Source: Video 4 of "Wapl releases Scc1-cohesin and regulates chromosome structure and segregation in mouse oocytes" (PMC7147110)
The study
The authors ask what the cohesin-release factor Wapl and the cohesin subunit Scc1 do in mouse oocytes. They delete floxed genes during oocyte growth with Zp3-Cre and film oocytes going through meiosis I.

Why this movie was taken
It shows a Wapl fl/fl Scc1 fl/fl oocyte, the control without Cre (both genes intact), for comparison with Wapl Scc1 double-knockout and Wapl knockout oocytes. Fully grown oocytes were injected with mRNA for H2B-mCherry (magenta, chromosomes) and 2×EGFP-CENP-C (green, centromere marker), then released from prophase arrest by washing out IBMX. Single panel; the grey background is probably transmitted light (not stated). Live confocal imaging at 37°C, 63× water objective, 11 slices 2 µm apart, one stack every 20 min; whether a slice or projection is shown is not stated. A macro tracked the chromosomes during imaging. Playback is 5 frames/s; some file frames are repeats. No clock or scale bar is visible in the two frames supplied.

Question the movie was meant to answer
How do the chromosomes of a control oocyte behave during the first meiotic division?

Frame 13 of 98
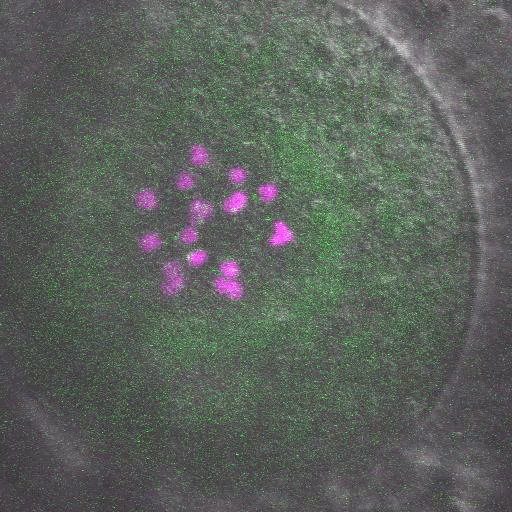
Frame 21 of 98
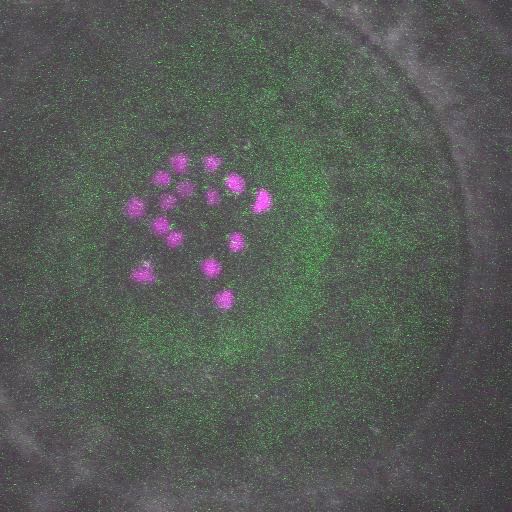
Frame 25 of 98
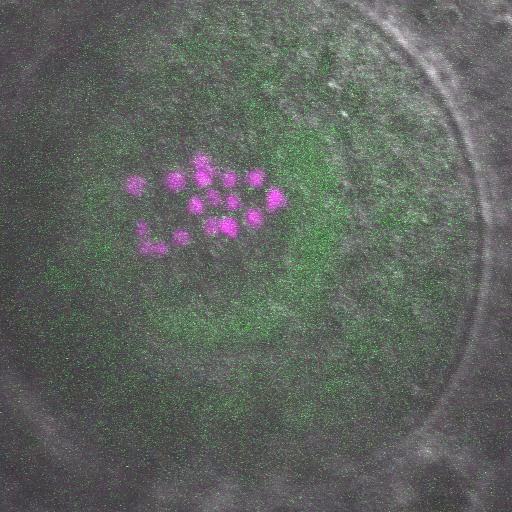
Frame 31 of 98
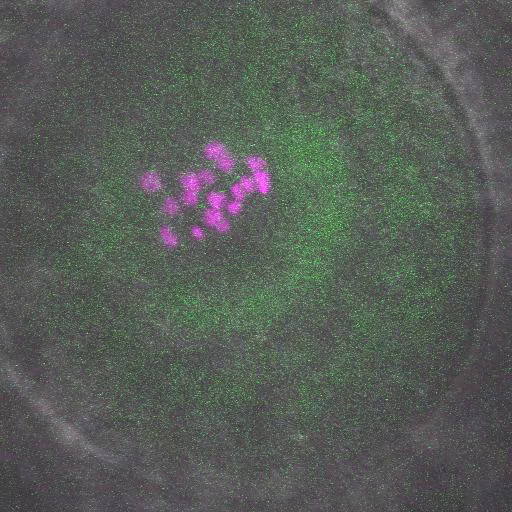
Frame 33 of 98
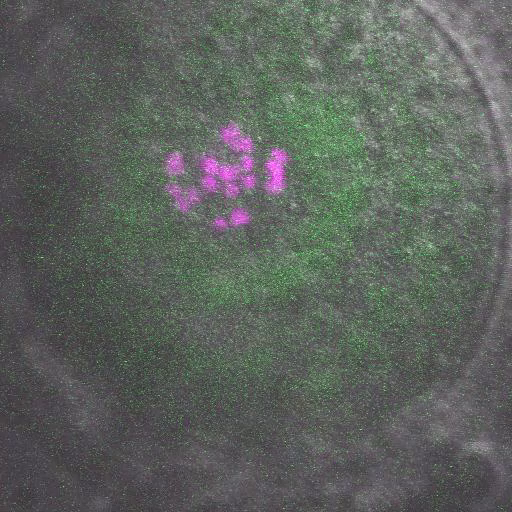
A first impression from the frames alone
The diffuse 2×EGFP-CENP-C-channel signal behaves like an organelle mantle around the spindle, not like free protein. Seen: the signal in this channel is raised in a crescent wrapping the chromosome region and low inside the clear zone. From about frame 44 the clear zone shrinks, and by frames 49-58 the signal is more of a filled pool in the cell centre behind the chromosomes. Established: mitochondria and ER gather around the meiosis I spindle in mouse oocytes, and flavoproteins autofluoresce under the excitation used for EGFP. Inference: freely soluble fusion protein would be expected to enter the spindle region and be displaced by organelles, which is the reverse of this pattern. Part of the 'excess CENP-C' may therefore be mitochondrial autofluorescence or organelle-associated protein. If so, the movie contains an unintended record of organelles surrounding and then filling in behind the relocating spindle.

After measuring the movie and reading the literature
Green haze probably traces mitochondria around the spindle
In six of six movies the faint green haze behind the centromere label forms a ring or crescent around the dividing chromosomes, and in three it clearly gathers on one side before division, as mitochondria are known to do, but no mitochondrial marker or uninjected egg was filmed, so the source of the glow is untested.

A mouse oocyte entering meiosis I gathers organelles around its spindle, then moves the spindle to the cell edge. This movie was made to follow chromosomes and centromeres, but its green background appears to record part of that rearrangement. The deciding tests come first because they are missing: no uninjected oocyte, EGFP-only oocyte or mitochondrial marker was filmed, so what glows is inferred.

The crescent is real. In the main movie the mean signal peaks some 92-132 pixels from the chromosomes at six sampled time points and is lower both inside and further out. Raw green shows the same dark zone, while transmitted light hardly differs. A ring or crescent appears in six of six movies, in control, knockout and double-knockout oocytes. The signal later becomes one-sided and the clear zone brightens. Shrinkage of that zone is not shown in the main movie, where about half the rays meet no ring, but its radius falls in four others.

One-sided pooling before anaphase is less general: clear in three of six (main, V5, V6), noisy in V2, absent in V1 and V3 until about anaphase. In V6, the only polar body measured, the polar body is nearly empty while the egg keeps a bright pool.

Free soluble protein does not explain a ring, although it may give a uniform floor. Labelled mitochondria ring the spindle and then concentrate behind it, while ER stays around it. Three oocytes favour mitochondria; V1 and V3 would fit ER equally well, unless their spindles moved along the viewing axis.

The light source is uncertain. Flavin autofluorescence in unlabelled mouse oocytes gives nearly the same sequence and follows a mitochondrial dye. In the main movie centromere spots fade as haze rises, which could be bleaching. Against autofluorescence, haze brightens in all six although total flavin signal is reported to fall, and in V1-V3 late haze follows the order of centromere brightness. Fusion protein held on organelles therefore remains possible.

The source paper does not mention the haze. Figs 1C and 3A show DNA only; Fig S1A labels green as CENP-C and shows uncommented haze.

The first reader's organelle reading is probably right, and its autofluorescence suggestion is plausible but untested. The underlying biology is published. What remains is a caution against reading diffuse green in these movies as CENP-C.

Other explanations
1. Fusion protein held on or near mitochondria or other organelles (about 25%, overlapping with the mitochondrial geometry). For: same geometry, brightening in 6 of 6, haze order following late spot excess in V1-V3. Against: main movie, lowest spots yet second-highest haze in its group. Not excluded; six display-scaled oocytes cannot separate it from autofluorescence.
2. ER rather than mitochondria (about 15%). For: ER also rings the spindle and stays with it, as the signal does in V1 and V3 until about anaphase. Against: in the main movie, V5 and V6 it becomes one-sided.
3. Free soluble 2xEGFP-CENP-C as the ring itself (about 4%). Against: it should enter the spindle region. A uniform soluble floor is possible: in V6 the clear zone (9), cortex (10) and front (10) are about 12 levels above outside, with the ring at 27-36.
4. Optical or display artefact (about 2%). Transmitted light differs by 0.1-7.7 levels against 17-37 for green, over six movies, but the regions were chosen on the green signal.

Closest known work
Nearest: PMC12835920 (opened), label-free FAD imaging of maturing mouse oocytes: perinuclear ring, central accumulation, spindle-shaped dark space, weak polar body, strong Mitotracker correlation. Same: pattern and sequence. Differs: 3 h interval, no injected EGFP or chromosome marker, and total signal falls whereas haze brightens here.
PMC6959240 (opened): labelled mitochondria ring the meiosis I spindle, then become strongly asymmetric behind it. Same: geometry and order in main, V5 and V6. Differs: specific label; V1 and V3 lack the early asymmetry.
PMC11095938 (opened): ER and mitochondria both accumulate at the spindle periphery in meiosis I.
PMC9023381 (opened): flavins excite near 450 nm, emit near 535 nm. PMC9562116 (opened): FAD in oocytes falls with a mitochondrial inhibitor.
Left as new: only that this centromere-probe channel carries the pattern; no biology.

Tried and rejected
Transmitted-light shading (nearly flat between ring and clear zone); mCherry subtraction (raw green agrees); repeated frames (removed); genotype effect (ring in 6 of 6). Withdrawn on rechecking: the nucleus of V6 as evidence (raw green does not separate it); haze independent of centromere brightness across movies (V1-V3 follow the same order); the 28/28 count as independent proof (it selects bright pixels). Threshold area of the clear zone dropped because open crescents leak; half-ring radius fails in V2 and is weak in the main movie.

